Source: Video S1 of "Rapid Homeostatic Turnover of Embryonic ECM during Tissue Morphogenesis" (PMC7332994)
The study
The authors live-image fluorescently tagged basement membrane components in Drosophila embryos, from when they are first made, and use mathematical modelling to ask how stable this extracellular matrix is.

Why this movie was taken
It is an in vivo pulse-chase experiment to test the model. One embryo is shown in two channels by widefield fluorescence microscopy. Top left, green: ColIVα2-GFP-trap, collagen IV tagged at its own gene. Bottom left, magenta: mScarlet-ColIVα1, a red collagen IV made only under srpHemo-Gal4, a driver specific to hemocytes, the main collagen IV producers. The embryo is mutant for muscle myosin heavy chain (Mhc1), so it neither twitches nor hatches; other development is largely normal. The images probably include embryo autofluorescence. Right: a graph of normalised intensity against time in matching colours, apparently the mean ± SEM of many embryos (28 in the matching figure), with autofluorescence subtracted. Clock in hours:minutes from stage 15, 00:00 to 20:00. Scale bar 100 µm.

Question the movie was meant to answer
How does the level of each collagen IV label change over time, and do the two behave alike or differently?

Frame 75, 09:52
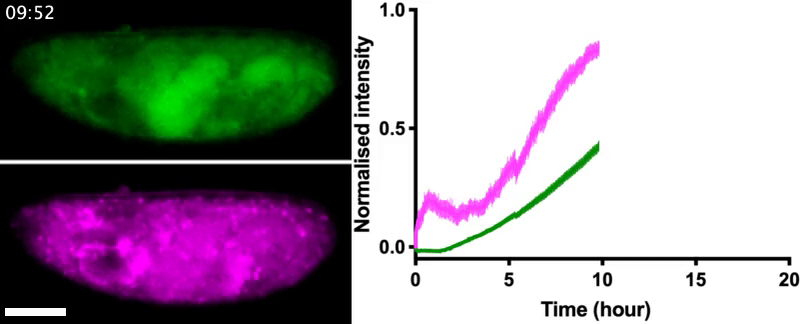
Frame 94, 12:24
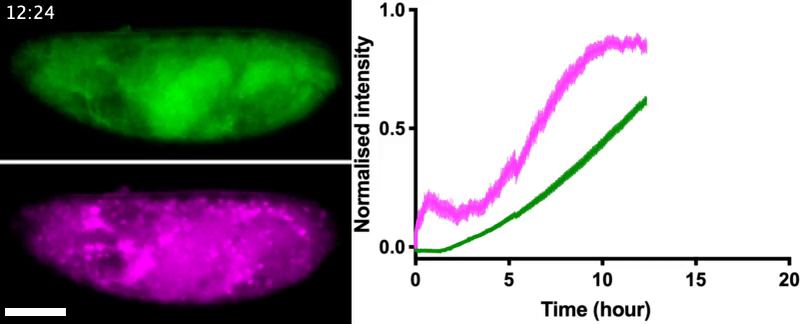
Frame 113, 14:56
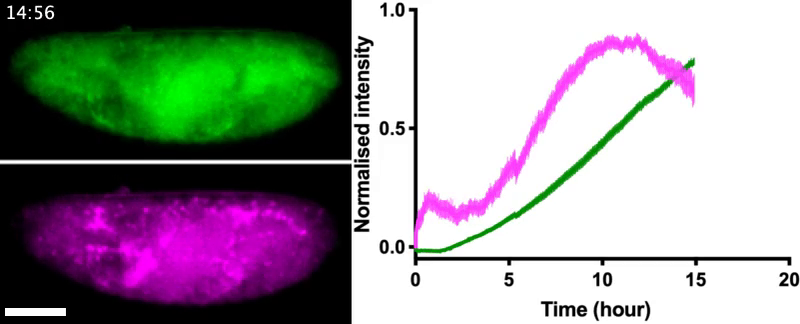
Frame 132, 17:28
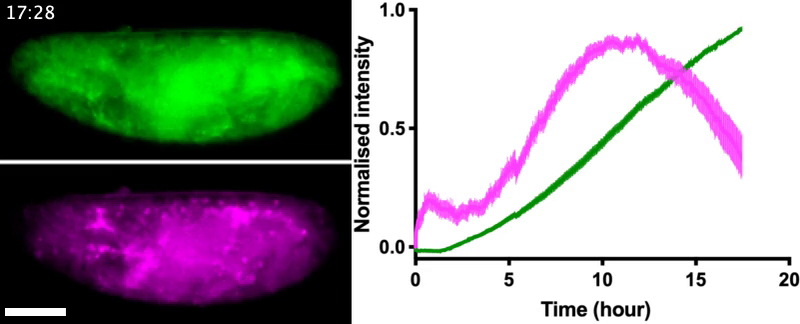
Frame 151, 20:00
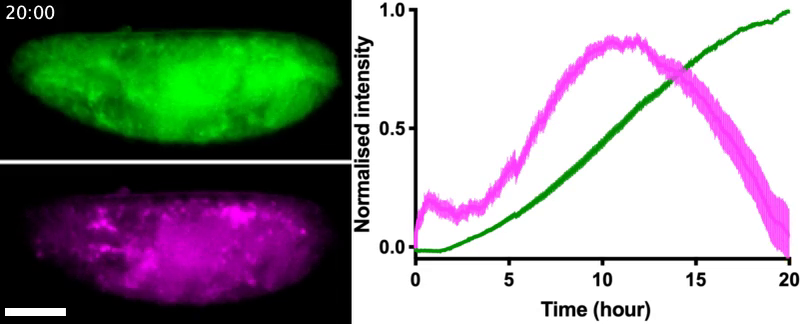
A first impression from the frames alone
A dorsal rear mScarlet-ColIVα1 depot forms near the plateau and is spared from the body-wide loss. Seen: a patch here brightens from about 11–12 h, stays in place and is barely dimmer at 20:00, while diffuse label fades, most strongly in the head. Uniform bleaching or uniform degradation would not spare one patch. Inference: the patch could be sessile hemocytes still making or storing α1, phagocytes or nephrocytes concentrating degraded collagen in lysosomes (mScarlet may survive there), or one unusually stable matrix deposit. If it is a sink, it would show where lost embryonic collagen goes. The notes mention the persistence but not a clearance organ.

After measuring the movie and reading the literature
Persisting collagen patch may be clustered blood cells
In one filmed fly embryo, red collagen fades almost everywhere except in one patch on the back toward the rear, which may be a cluster of the blood cells that make this collagen, although single cells could not be seen in it and most other bright spots do fade.

Red collagen IV in this embryo is made only by cells with an active hemocyte driver. The first reader saw one patch on the rear dorsal side brighten and persist. That is correct for this embryo: it is the only one of 44 body tiles to keep at least 95% of its signal, and the only one of four bright depots not to dim. Pixels that never reach the display ceiling agree, and drift after frame 101 is small. It starts nearer 9 than 11 h on the movie clock, and some contribution from focus cannot be ruled out. The other embryos in the graph are not available, so the count is one.

What it is has not been tested directly, since cells are not resolved in it. The best guide is a confocal movie of one other embryo, where a cluster of single, vesicle-filled cells persists as matrix label fades. There, cell-sized peaks in the cluster rise from 8 to 21 and end at 13, while those outside fall from 134 to 54. I therefore favour hemocytes gathering and adding up their label, at about 65%.

Several results limit this. Spared label is not a general property of hemocytes: 35 of 42 other spots in the main movie dim, with median 0.84 against 0.81 for the background. The confocal cluster lies elsewhere, was picked by eye, and ranks only at the 86th to 95th percentile for persistence. No arriving cells were resolved in the main patch.

The sink idea has no support here. Green collagen is not raised at the patch or in the confocal cluster cells, though autofluorescence, bright matrix and acid quenching make that weak. The paper's Figure S3D, from three embryos, shows red label inside hemocytes rising after about 13 h while it falls outside, and Figure S2A-B shows the driver declining but still on in clumps. Late synthesis, retention and uptake all fit.

The paper shows the patch in Figure 2A at 24:00 without comment, and warns that continued synthesis affects this pulse-chase. Large dorsal rear hemocyte clusters are known in older larvae. What remains new is small: one persistent patch in one embryo, unexplained in detail. Hemocyte markers in the same genotype, a count across embryos, and photoconverted matrix followed into late hemocytes would settle it.

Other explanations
1) Focus or tissue movement, about 12%. For: sharpness rises; tissue moves before 8 h. Against: later shift 2 px or less with contrast still rising; no matching green change.
2) Hemocytes taking up degraded collagen, about 10%. For: S3D late rise; phagocytes. Against: 35 of 42 other spots dim; GFP in mmc3 box cells is not above their surround (cell minus ring -14.4 to +3.2), although matrix is bright and GFP may be quenched in acid compartments. No test of transfer.
3) Nephrocytes or another fixed sink, about 6%. For: dorsal place, trailing line. Against: the line dims (162 to 128); no such site in mmc3, whose 50 µm depth may miss it.
4) Stable matrix deposit, about 5%. Against: endogenous green collagen not raised (213 against 216), but gut autofluorescence weakens this.
5) Autofluorescence, about 2%: the only control (Fig 1A, no GFP, green) shows gut signal and cannot address red.
Clipping alone and uniform bleaching are excluded.

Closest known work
Nearest: PMC7332994 (source, opened): same genotype; hemocyte-held label rises late while outside label falls (S3C-D, n = 3). What is left as new: the location and persistence of one patch in 1 widefield embryo. 
PMC4357286 (opened, passages): large dorsal hemocyte cluster in A7 of third-instar larvae, sessile clusters with embryonic-derived cells. Same: dorsal rear clustering. Differs: stage, no collagen measured. 
PMC5714436 (opened, passages): embryonic hemocytes deliver collagen IV locally; heart begins to beat at stage 17. Differs: no late persistence. 
PMC8415499 (opened, passages): review; crystal cells stay clustered anteriorly at the end of embryogenesis. Differs: position. 
Abstracts only: PMC5537569, PMC4359741 (larval sessile sites), PMC2941037 (hemocytes and collagen IV at renal tubules). 
In 7 searches no paper surfaced that describes a dorsal rear sink for embryonic collagen IV; the search covers titles and abstracts only.

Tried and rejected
Claim that hemocytes in general keep their label: came out against (7 of 42 matched spots keep at least 0.95; mmc3 outside peaks 134 to 54). Claim that the mmc3 cluster is unique: weakened (86th-95th percentile). GFP enrichment in mmc3 cluster cells as a sign of uptake: none. Cells streaming into the patch (kymograph): not resolved, although moving spots were visible before 8 h. First spot count was spoiled by the white panel divider and discarded; repeated in a check. Most-persistent-window in mmc3 (ratio 2.6) was a minor spot outside the cluster; it counts against the cluster being the most persistent site. Per-cell brightness in mmc3 is threshold- and clip-limited (about 22% clipped), so not used as evidence of retention.

